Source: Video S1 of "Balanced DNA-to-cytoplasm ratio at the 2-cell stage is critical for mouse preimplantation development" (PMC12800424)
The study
The authors make parthenogenetic mouse embryos with altered ploidy and cell size, and test how the ratio of DNA to cytoplasm affects early development.

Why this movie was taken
To follow cell cycle and mitosis from the 2-cell stage on. Left, three normal-sized haploid embryos (Hap); their row labels are the authors' categories for each example. Top right, a normal-sized diploid (Dip; cytochalasin B during activation). Bottom right, a half-sized haploid (Halved-Hap; CK-666 made meiosis II nearly symmetric, so it starts as two equal cells and has twice the usual cell number). Each pair shows bright field (one mid-plane slice, cell outlines) and H2B-EGFP expressed from Rosa26 (chromatin, white; spinning disk confocal Z-projection). Clocks are hours:minutes post-activation and differ by panel: Hap 33:50-49:50, Dip 30:00-46:00, Halved-Hap 33:00-49:00; about 15 min per frame. Scale bar 20 µm.

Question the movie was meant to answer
How do chromosome segregation and cell division proceed in each embryo type, and do they differ?

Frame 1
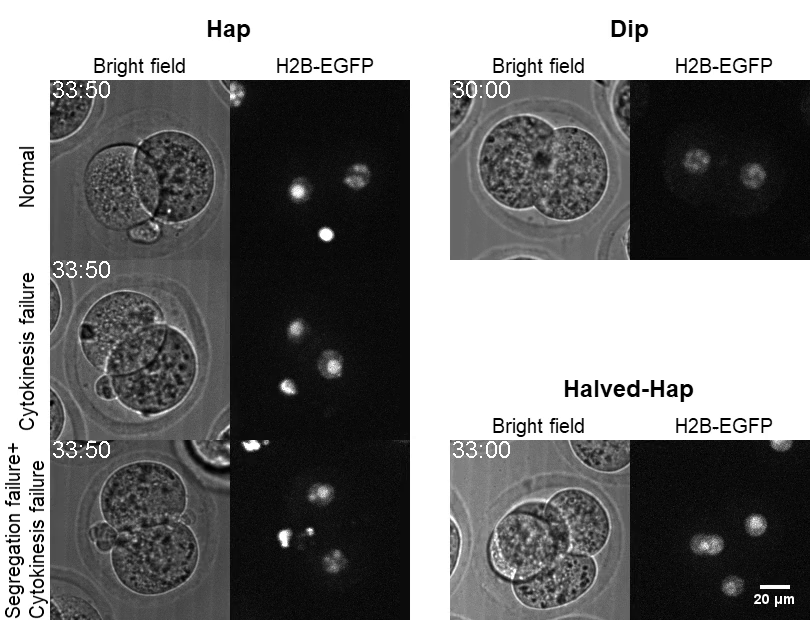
Each embryo here is a parthenote, an egg activated without sperm, so all its chromosomes are maternal and its cytoplasm is egg-derived. Cleavage divides that cytoplasm among blastomeres with almost no growth: in each round the DNA replicates, a spindle separates sister chromatids, and a furrow splits the cell. Because mouse eggs lack centrioles, early spindles are known to assemble from acentriolar microtubule organizing centres. The experiment asks whether one chromosome set in a full-sized blastomere can complete this reliably, and whether adding a second set (Dip) or halving the cytoplasm (Halved-Hap) changes the outcome.

All the embryos are now between divisions. The Hap and Dip embryos have two large blastomeres, whereas the Halved-Hap has four smaller ones, two with overlapping nuclei in projection. H2B-EGFP marks discrete, rounded nuclei, with no metaphase plates or separating chromosomes. Dark gaps in the Dip chromatin are probably nucleolar precursor bodies; bright foci in several haploid nuclei could be perinucleolar heterochromatin or early condensation. The compact bright chromatin outside the Hap blastomeres lies in polar bodies, which the Dip lacks here, as expected if cytochalasin B made it retain that chromosome set. Nothing yet distinguishes the Hap embryos that will fail.

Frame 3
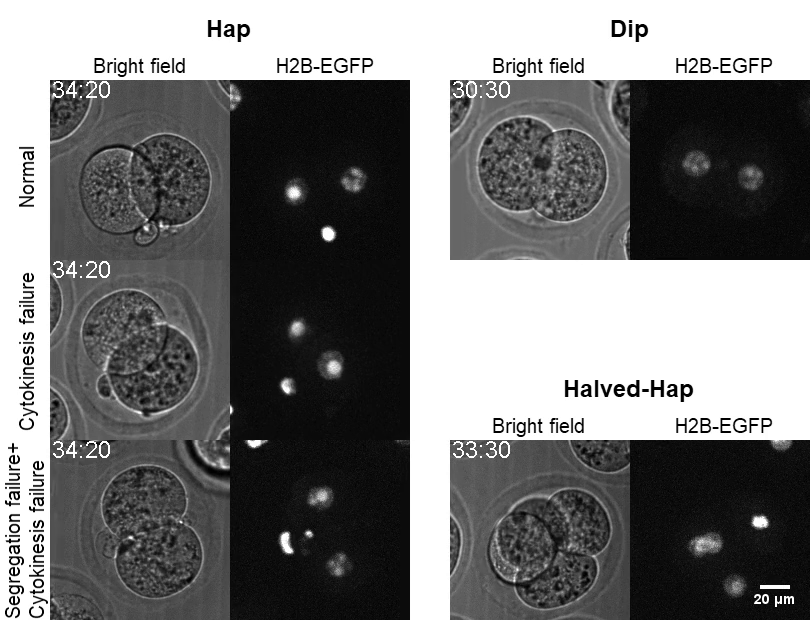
One Halved-Hap blastomere has entered mitosis ahead of its three sisters. Its chromatin was still a rounded nucleus at 33:15, but by 33:30 it has collapsed into a small, much brighter, slightly irregular mass, while the cell itself stays round with no furrow. So the step took no more than about 15 minutes, as expected when CDK1-cyclin B activity rises in a switch-like way, condensins compact the chromosomes and the nuclear envelope breaks down. The mass is probably at prometaphase or early metaphase, since no clear plate or separating sets can be seen. The overlapping pair of nuclei has become more irregular and may be approaching condensation, but the projection leaves this uncertain; the fourth nucleus remains rounded. The blastomeres of this embryo are therefore not tightly synchronised.

The Hap and Dip nuclei remain in interphase. The bright Hap foci persist without compaction of the whole nucleus, which slightly favours heterochromatin over imminent mitosis.

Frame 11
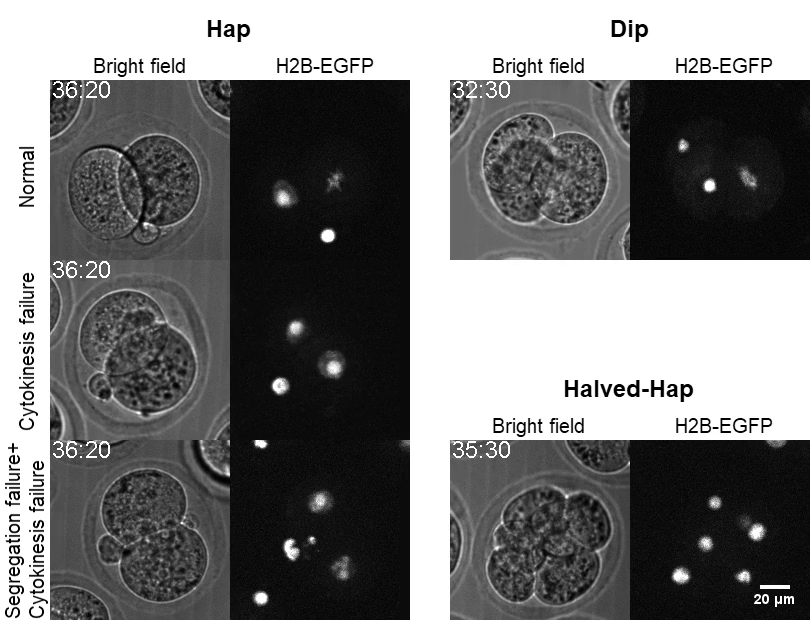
The Dip blastomeres pass through mitosis almost together, while the haploid embryos are staggered. Both Dip nuclei are in interphase at 31:45 and form plates by 32:15. By 32:30 one cell has separated its chromatin into two compact sets and bright field shows a boundary between the daughters, while its sister still holds a plate, so anaphase and furrowing took about 15 minutes.

In the Halved-Hap, the first mitotic mass spread into an irregular cluster at 33:45, supporting prometaphase. One of the overlapping pair condensed at the same time, and both cells had separated their chromatin by 34:15-34:30. The other member of the pair followed by 35:00; the last nucleus stayed rounded until 35:15 and is condensed at 35:30.

In the "Normal" Hap, one blastomere has condensed its chromosomes into a star-like cluster, probably prometaphase with attachments still forming. Its sister, with the bright focus, remains in interphase, further favouring heterochromatin over early condensation. The other Hap embryos have not entered mitosis. Single examples cannot show whether ploidy sets this timing.

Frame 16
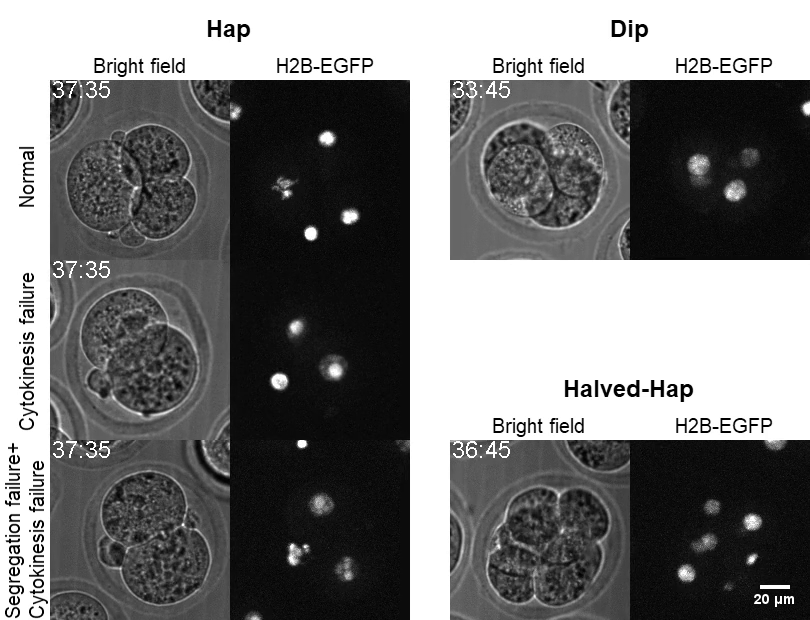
The "Normal" Hap shows that one chromosome set in a full-sized blastomere can align, separate and be followed by cytokinesis. Its star-like cluster tightened into a plate at 36:35, split into two sets by 36:50, and by 37:05 a furrow had made two daughters. Its sister condensed only at 37:20 and now has loosely scattered chromosomes, probably in prometaphase, about 90 minutes behind the first cell's condensation at 35:50.

The second Dip blastomere separated its chromatin at 32:45. The Dip daughters have since formed rounder, larger and dimmer nuclei, consistent with decondensation and nuclear envelope reassembly within about an hour.

In the Halved-Hap, the last blastomere stayed as a loose cluster until 36:30, longer than the first one's mitosis, then resolved into a compact bright mass and a fainter one. This is probably anaphase; the unequal brightness could be depth or uneven segregation.

Both future-failure Haps remain in interphase. The lobed bright chromatin beside the lowest one is in a polar body, where fragmentation may reflect degeneration.

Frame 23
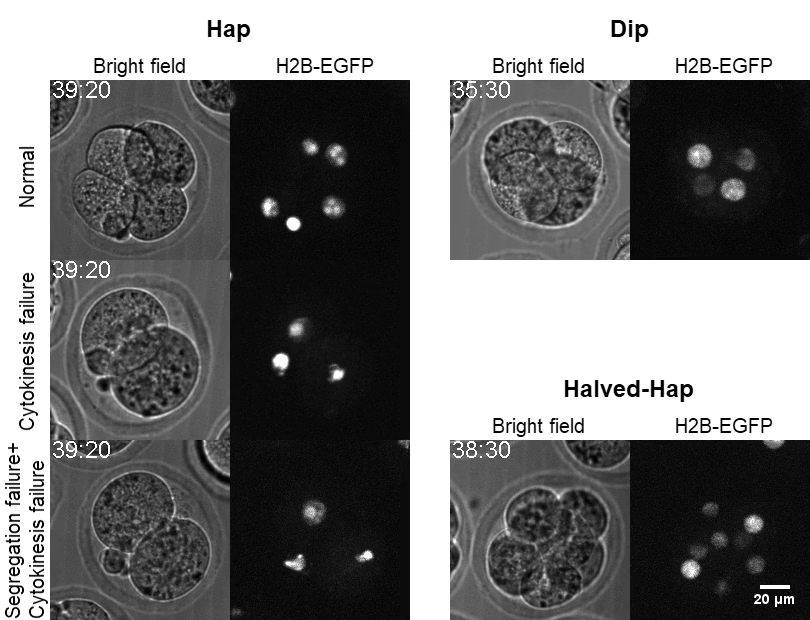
The second "Normal" Hap blastomere has now segregated its single chromosome set and divided, just over an hour after condensing, so this embryo completes the 2- to 4-cell transition. Its chromosomes stayed scattered through 37:50, drew together at 38:05 and formed two ragged sets by 38:20; two daughters are evident by 38:35. The older daughters' nuclei have expanded and show several bright foci, probably pericentromeric heterochromatin gathering around nucleolar precursors.

Both future-failure Haps have entered mitosis, each in one blastomere. In the "Cytokinesis failure" embryo, the larger cell's diffuse nucleus collapsed into a small irregular mass between 39:05 and 39:20. In the lowest embryo, chromatin tightened at 38:05, spread loosely, then compacted by 39:20; this probably reflects a longer prometaphase, but anaphase is not visible. Their sisters remain in interphase.

The last Halved-Hap products now form rounded nuclei, supporting completed anaphase. Dimness in other nuclei too favours depth over uneven segregation. The Dip nuclei have enlarged further in interphase.

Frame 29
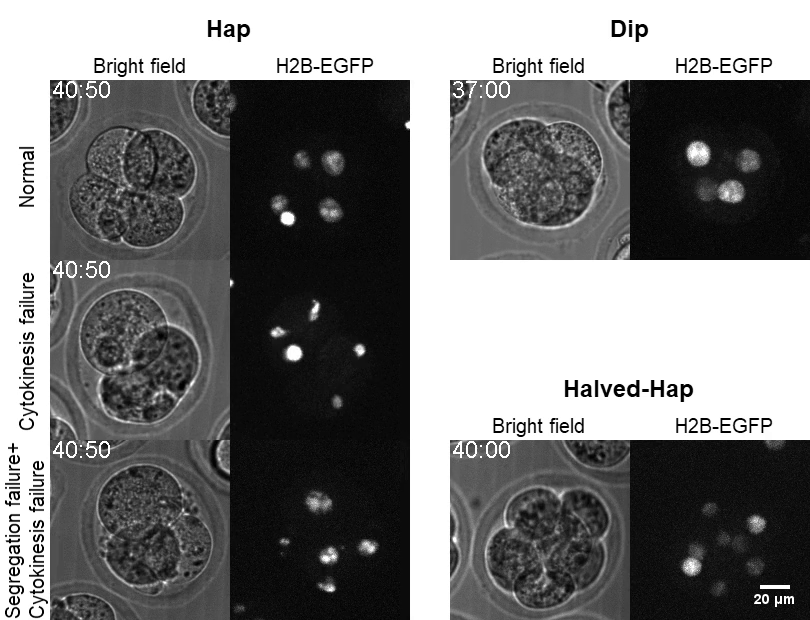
Both failure-category haploids can still separate one chromosome set, so any defect is not an inability to enter anaphase. In the "Cytokinesis failure" embryo, the larger blastomere spread its condensed mass into a loose cluster, drew it into a ragged plate by 40:20 and had two well-separated compact sets at 40:35. A small chromatin speck trails one set at 40:35 and is gone by 40:50, probably a lagging chromosome that caught up. At 40:50 the cell's surface is indented and contorted, probably by actomyosin contraction, but whether it can complete a stable furrow is not yet clear. Its sister condensed by 39:50, stayed scattered through 40:35 and now appears to have two sets in a still-round cell, probably anaphase before furrowing.

In the lowest embryo, the mass separated at 39:35, about 90 minutes after tightening, and two daughters with expanding nuclei followed. From 40:35 a tiny separate chromatin body lies between their nuclei, probably a micronucleus from a lagging chromosome, though a polar-body fragment is possible. This blastomere therefore divided, perhaps not cleanly, leaving its labelled failures to another mitosis. Its sister's nucleus is more lobed, with several bright foci, but not clearly condensed.

The "Normal" Hap, Dip and Halved-Hap remain in interphase.

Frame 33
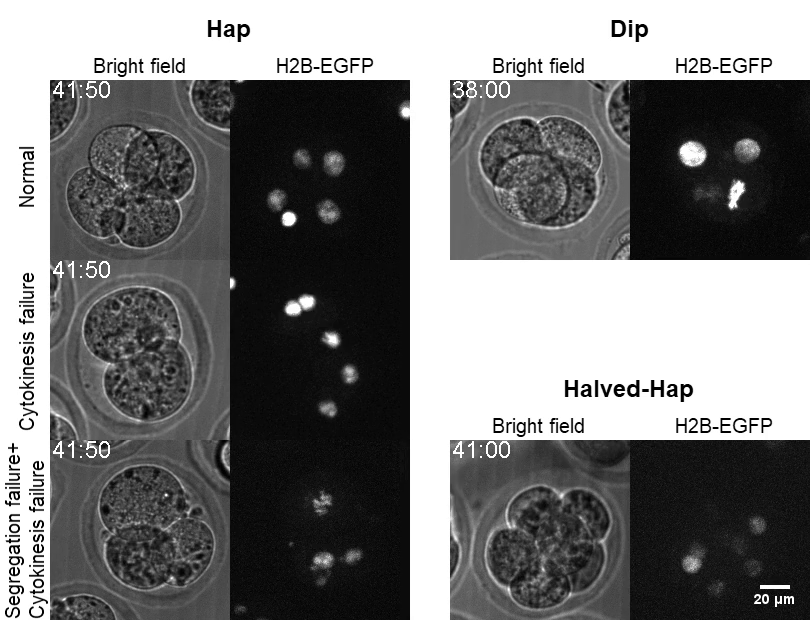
Cytokinesis fails in both blastomeres of the "Cytokinesis failure" embryo although chromosome segregation has succeeded. The lower cell looked partitioned at 41:05-41:20, with a boundary between its two chromatin sets, but by 41:35 it was a single rounded cell containing both, so its furrow probably regressed before abscission. Its sister bent without completing a furrow, and its two sets, far apart at 41:05, lie side by side at 41:50. The sets have become rounded nuclei, so mitotic exit proceeded and each cell is now binucleate. A weak central-spindle signal or unstable contractile ring could explain this; human haploid parthenotes also regress furrows, with compromised RhoA activation (PMC5484709). Each cell already holds two haploid sets, so if both replicate and share one spindle next mitosis, its daughters would be diploid.

In the lowest embryo, the undivided blastomere condensed its chromatin by 41:05, and its chromosomes remain scattered from 41:20 onward, consistent with prometaphase without alignment so far.

One Dip blastomere enters the next mitosis about five hours after its last, going from star-like cluster at 37:45 to plate at 38:00; its dim neighbour may be following. The "Normal" Hap and Halved-Hap remain in interphase.

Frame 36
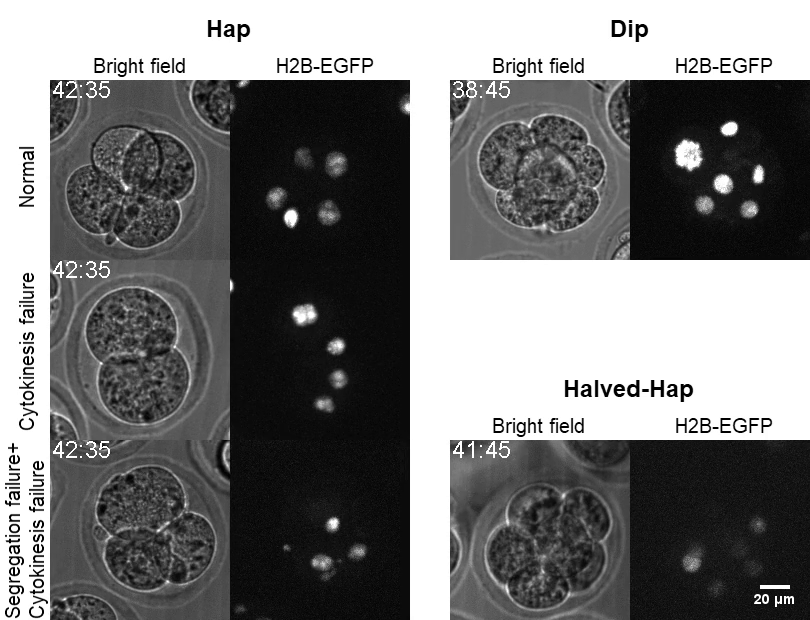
The third round of cleavage spreads through the Dip embryo, while the unaligned haploid mitosis in the lowest embryo seems to be ending without segregation. The first Dip plate splits at 38:15, and its daughter nuclei are already rounding and dimming by 38:45. Its dim neighbour did follow: that nucleus broke into irregular chromatin at 38:00, and by 38:30 an extra compact set has appeared, with a very faint body beyond it that is probably its deep sister set. The upper neighbour went from an interphase nucleus to a plate within 15 minutes and by 38:45 has two separate sets. The fourth cell has held a rosette since 38:15, either prometaphase or a plate seen end-on.

In the lowest embryo, scattered chromosomes draw into one small compact mass by 42:20, shifted toward the neighbouring cells. It is slightly broader at 42:35, with no second set or daughter boundary. This favours mitotic exit without segregation, probably from faulty spindle attachment, though late metaphase seen end-on is still possible.

Both blastomeres of the "Cytokinesis failure" embryo remain rounded and binucleate, so no late furrow rescues them. The "Normal" Hap and Halved-Hap stay in interphase.

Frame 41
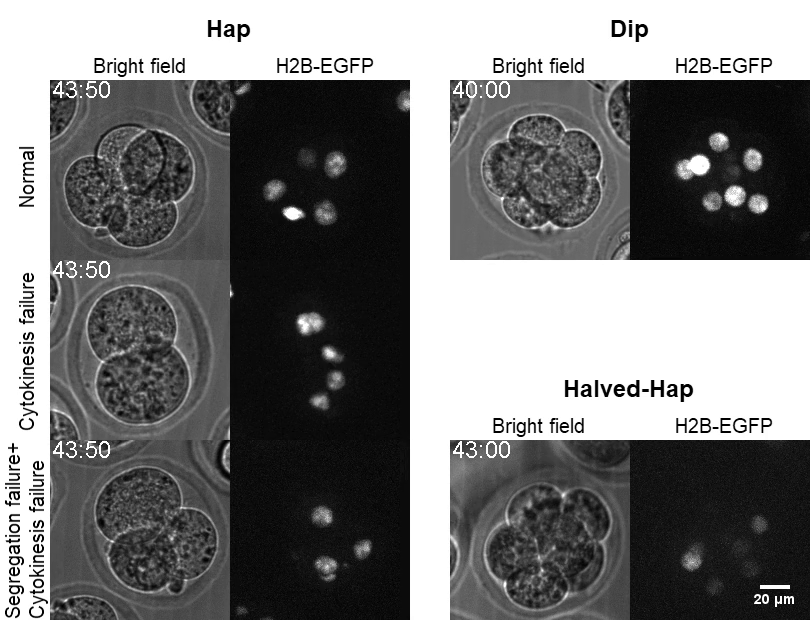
The undivided blastomere of the lowest haploid embryo has left mitosis without separating its chromosomes, and its attempt at cytokinesis has failed too. Its free surface shows two notches at 42:50 and one at 43:05, then rounds up by 43:35, so contraction probably began with no separated chromosome sets to place a furrow between. Meanwhile its compact mass loosens from 42:50 into one larger, rounder nucleus by 43:50. That argues against the end-on metaphase I left open. It was in mitosis for roughly 75-90 minutes, as if the checkpoint was satisfied or slipped before stable bipolar attachment. Spindles are unlabelled here, but in the study's tubulin movie a haploid blastomere with a monopolar-like spindle likewise keeps one chromatin mass and forms one nucleus. If its DNA had replicated, both sister sets now share one nucleus, making it diploid. The middle embryo's cells remain undivided.

In the Dip, the rosette collapses at 39:00 and resolves by 39:15-40:00 into two overlapping nuclei, one bright and one dim, so its spindle probably pointed along the viewing axis. Seven nuclei are clear and an eighth stays faint and deep, so the embryo has probably reached the 8-cell stage.

The "Normal" Hap and Halved-Hap remain in interphase, the Halved-Hap's first daughters for almost nine hours, versus about five to six in the Dip.

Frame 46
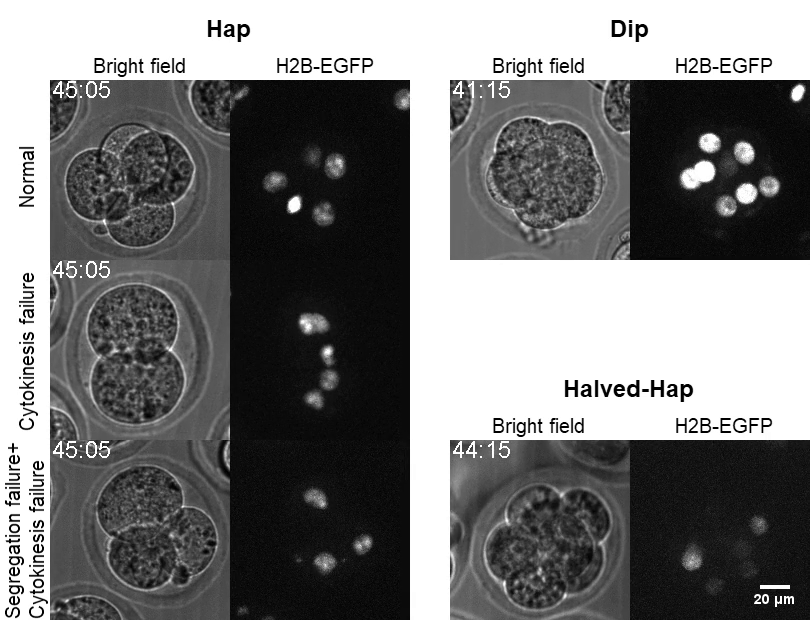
The Dip blastomeres appear to begin spreading against one another, as at the start of compaction, at about the 8-cell stage. Between 40:00 and 41:15 their outer surfaces flatten and the boundaries between them fade, although notches remain. In normal mouse embryos, compaction depends on E-cadherin adhesion and rising cortical actomyosin tension; a shift in the bright-field slice could exaggerate the smoothing here. The nuclei stay round and interphase while most brighten, probably as H2B-EGFP accumulates, since no chromosomes condense.

In the lowest haploid embryo, the blastomere that failed to segregate remains whole. Its single nucleus moves inward from near its neighbours and becomes elongated and uneven, probably because the envelope re-formed around poorly gathered chromosomes. In the middle embryo, both cells remain undivided, and the upper one's two nuclei touch.

The "Normal" Hap and Halved-Hap show no new mitosis. The Halved-Hap's first daughters have now been in interphase for about ten hours, so halving the cytoplasm does not give this embryo the Dip's rapid cycle.

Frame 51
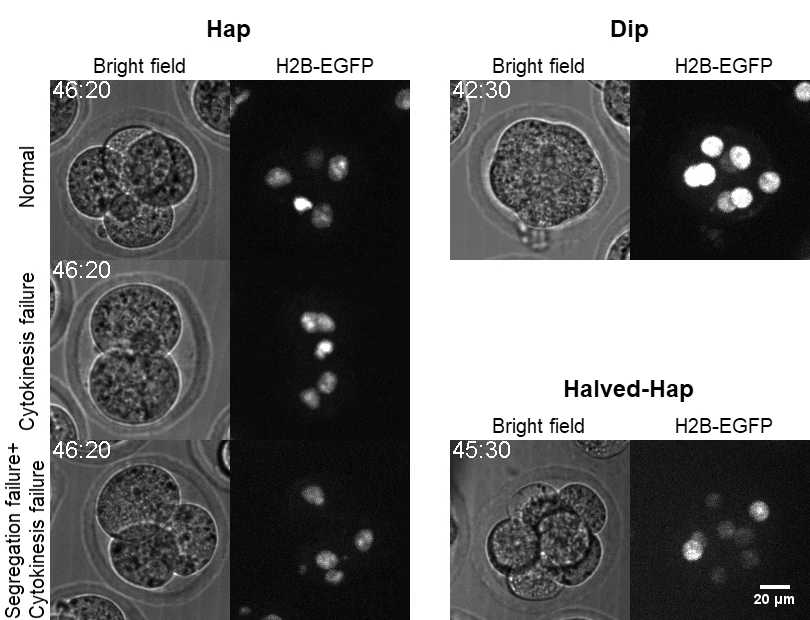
The Dip compacts further, as its blastomeres flatten against one another with nuclei still in interphase. From 41:15 to 42:30 the notches between cells grow shallower frame by frame, until the embryo has a nearly continuous, gently scalloped outline. This steady progress favours real compaction over the slice shift I allowed for. Spreading adhesions and tension along the free surface probably drive it. None of the haploid embryos shows comparable smoothing, but they are at earlier division stages or on slower schedules.

In the Halved-Hap, about eight rounded nuclei become visible at 45:30. A sudden focus change reveals them, so this is not a division; it supports depth as the reason several looked faint. Its cells remain distinct and uncompacted, its first daughters over eleven hours into interphase.

In the lowest Hap, a lobed chromatin mass is again clear from 45:20 beside one small daughter's nucleus. It has come and went from view there for hours, that nucleus never condenses and no furrow forms, so this is probably polar-body chromatin moving over the cell. The tiny body between the two daughters' nuclei also persists, now for more than five hours, as a micronucleus would. The "Normal" and "Cytokinesis failure" embryos show no new mitosis.

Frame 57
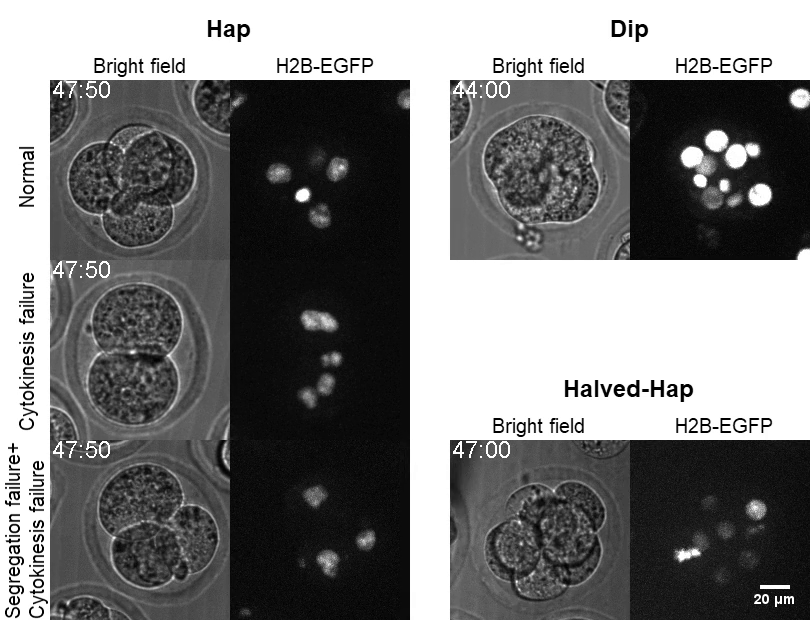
The Dip has begun its fourth round of cleavage within the compacted embryo. A round cell outline becomes distinct at 43:30, one nucleus condenses into a clumped chromosome mass at 43:45, and by 44:00 four small, compact sets lie among about six larger nuclei. This fits two cells in anaphase or telophase, although only one was seen condensing and the pairings are unclear. A notch returns to the outline as they divide, perhaps because mitotic cortical tension rounds cells and temporarily weakens their spreading.

The Halved-Hap also resumes dividing, in two cells. One bright nucleus stays round until 46:30, condenses by 46:45 and forms a plate-like bar at 47:00; a dimmer nucleus across the embryo forms its own bar at 47:00. These half-sized haploid cells are thus aligning their chromosomes without obvious delay. The bright nucleus can be followed back to a set that separated at 34:15-34:30, so its interphase lasted about 12 hours and the slow step is interphase, not mitotic entry.

The full-sized haploids show no clear new mitosis. The upper binucleate cell's nuclei now overlap as one elongated mass; contact is likelier than fusion.

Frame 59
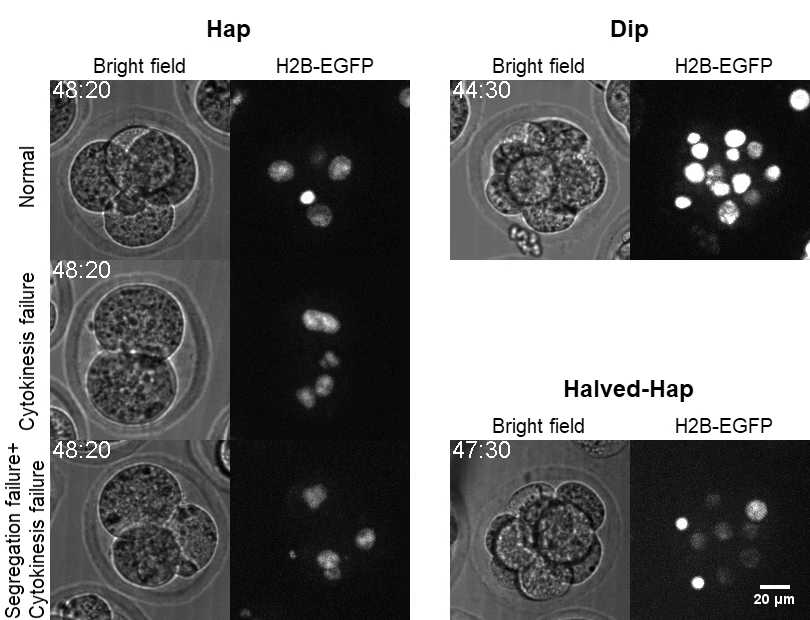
The Dip's fourth cleavage becomes a burst, and compaction loosens. All four of the brightest rounded nuclei at 44:00 are condensed by 44:15, as two plates and two clusters or rosettes, so each went from interphase-like to mitotic within about 15 minutes. By 44:30 those plates are gone and about 13 chromatin bodies are visible, many small and compact, so most of these cells have probably segregated their chromosomes. The two dimmer nuclei left at 44:00 follow: the lower is granular by 44:15 and the central one by 44:30, so all eight cells enter mitosis within about 45 minutes. The smooth outline has become deeply scalloped with distinct, rounded cells. This supports mitotic rounding overcoming adhesive spreading; in fertilised mouse embryos too, dividing 8-cell blastomeres round up and bulge from the compacted mass (PMC2781390). Whether the cells will recompact is not yet visible.

The Halved-Hap's bright plate splits by 47:15 into two sets of similar size and brightness, which move slightly further apart by 47:30. Their wide separation suggests they now lie in separate daughters. Alignment and anaphase thus took about half an hour from condensation, without visible missegregation. The dim plate persists at 47:15 and blurs at 47:30, so its outcome is still open.

The full-sized haploids remain in interphase, and the middle embryo's two cells stay undivided.

